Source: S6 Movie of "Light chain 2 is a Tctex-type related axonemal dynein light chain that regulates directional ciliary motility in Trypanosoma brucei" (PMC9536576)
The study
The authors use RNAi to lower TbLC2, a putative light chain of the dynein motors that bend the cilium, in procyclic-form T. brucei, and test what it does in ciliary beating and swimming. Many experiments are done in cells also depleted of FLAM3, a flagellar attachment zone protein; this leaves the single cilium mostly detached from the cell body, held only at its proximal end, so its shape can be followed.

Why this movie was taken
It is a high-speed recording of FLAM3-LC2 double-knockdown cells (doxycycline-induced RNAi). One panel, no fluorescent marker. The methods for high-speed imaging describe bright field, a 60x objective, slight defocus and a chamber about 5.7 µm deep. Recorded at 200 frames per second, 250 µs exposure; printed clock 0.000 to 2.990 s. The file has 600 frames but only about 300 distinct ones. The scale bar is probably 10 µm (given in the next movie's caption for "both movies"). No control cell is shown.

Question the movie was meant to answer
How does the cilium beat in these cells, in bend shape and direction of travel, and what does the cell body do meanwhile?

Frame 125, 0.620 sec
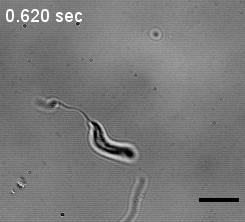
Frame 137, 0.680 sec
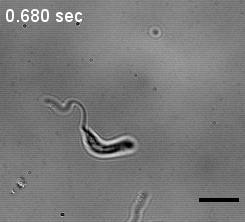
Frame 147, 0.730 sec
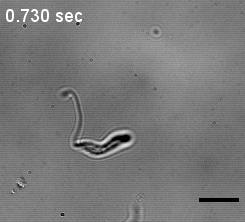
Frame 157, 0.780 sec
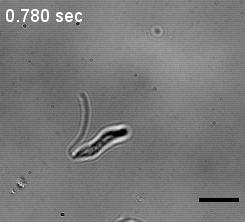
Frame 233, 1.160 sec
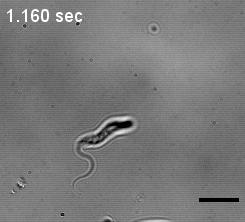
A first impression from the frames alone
A travelling bend stops partway and goes back the way it came. Seen: tip-formed bends run toward the base, halt (about 5 µm from the body near 0.66 s, about 3 µm near 1.435 s, if the bar is 10 µm), then move out at about half their inward speed. The bend behind each outgoing loop does the opposite: it starts outward, then runs in (near 1.03 and 1.745 s). Usual accounts of trypanosome reversal have a new wave started at the other end. Here the direction of an existing bend flips. Inference: travel direction may be a whole-axoneme state, separate from where a bend was born, so dynein switching order can invert around a bend already present. Passive unbending plus drag could explain part of the first case, but less easily the later inward return.

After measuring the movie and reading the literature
Trypanosome bends stop and travel back
In two recorded trypanosome cells, bends already moving along the whip-like cilium toward the body stopped partway and moved back toward the tip when beating switched direction, as was described in 2020 for the related parasite Leishmania.

What could not be tested comes first. There is no fast control movie, nothing reads out dynein activity, and only two cells were measured. The cause, and any link to LC2, is open.

A trypanosome swims by sending bends from the tip of its cilium to the base, and turns by briefly sending them the other way. The first reader noticed that at such a switch a bend already on its way in seems to stop and go back. I traced the cilium and plotted curvature along its length every 5 ms.

Four forward-to-reverse switches could be traced, two in this cell and two in the still cell of S8. In all four, bends running in stop partway and move out again. A further switch in this movie could not be traced. The second reversal is the one clean case over a long path: two neighbouring bends of opposite sign run in, stop and run out as unbroken V-shaped tracks, one going from 17 to 8 and back to 15.5 µm from the body, at about 220 µm/s in and 140 out. The first reversal agrees but leans on hand-guided traces. In S8 the way out is shorter, and the distal bends lose most of their curvature. A third bend there stalls about 30 ms before the others and almost vanishes before it moves out.

Passive unbending does not explain the clean case. An elastic filament started from the measured shape moves its bend about 1 µm while losing more than half its curvature. That crude model was not run on S8, where the fading bends may be partly passive. Rotation is unlikely in S8, where the body is still; in this movie a partial roll is not excluded.

The opposite switch does not support the reader. In neither of the two returns examined is a single bend shown to flip. Near 1.03 s one loop fades while another of the same sign grows further out, and the bend near the tip splits into two peaks as it turns. A whole-axoneme state is also too strong, since a basal bend in S8 stays put while distal bends run in.

The source paper counts switches, but in the passages and Fig 7 I found no account of the turn. In Leishmania it is already described: a tip-to-base wave 'stalls and then reverses'. What may be added is the species and the near-simultaneous turn of two neighbouring bends. This is a real example of a known kind of event, and older Crithidia work that I could not open may narrow it further.

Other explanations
1. Passive unbending plus drag (about 8% as the whole cause). Linear elastic relaxation from S6 frame 289 moves the positive peak from 8.0 to 9.2 µm as it drops from 0.57 to 0.23/µm; from frame 292 it goes 8.2 to 9.0 at 0.26. The real bend reaches 15.5 µm at about 0.5-0.9. Limits: small-slope, tip cut off at 11.5 µm in the frame-289 start, one event. Not run for S8, where fading distal bends may be partly passive.
2. Inward bend ends, separate bend begins (about 7%). Not seen in the S6 second reversal. Not fully excluded for the S6 first reversal or the S8 proximal bend. It is the better account of the main loop near 1.03 s.
3. Rotating helix in projection (about 5%). Anterior body curvature in S6 keeps its sign but drops to about zero at frames 280 and 301, sampled every 3 frames, so partial rotation is possible there. In S8 the body is still through both turns; the free cilium alone could still twist, and depth was not measured.
4. Spliced or repeated frames: excluded for S6 (clock continuous, all frames distinct); S8 not tested for repeats.
5. Effect of LC2 loss: cannot tell. FLAM3 KD cells also switch (Fig 7E-F); how their bends turn is not shown.

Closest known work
PMC7595685 (opened by keyword), Leishmania 2020, nearest: switching starts with 'a tip-to-base wave that stalls and then reverses, giving a bend that gradually propagates towards the flagellum tip'; plots tangent angle over time. Same central event. Left as new: T. brucei, detached cilium, 200 Hz, and two neighbouring bends of opposite sign turning close in time. Its Fig 3 was not viewed and might show that too.
PMC5110981 (opened by keyword): cAMP-driven wave reversal in Leishmania axonemes; no turning bend in passages read.
PMC6737910 (opened by keyword): T. brucei tumbling has reversed distal beating with a locked proximal part; resembles S8's fixed basal bend.
PMC12637542 (opened by keyword): dynein mutants and beat switching in Leishmania; cites a 1988 paper on Crithidia wave reversal that I could not open and that may contain this.

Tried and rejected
Automatic tracing failed in crossing-loop and out-of-focus frames; frames 121-129, 209-217 and 341-362 were traced from hand-placed points snapped to the ridge, not every frame. Rejected: duplicated frames; passive relaxation for one event; single-bend flip of the main loop near 1.03 s. Weakened after rechecking: my earlier statements that three bends turn together, that amplitude is always kept, and that a tip bend cleanly goes out and back. The third S6 switch was not resolved.

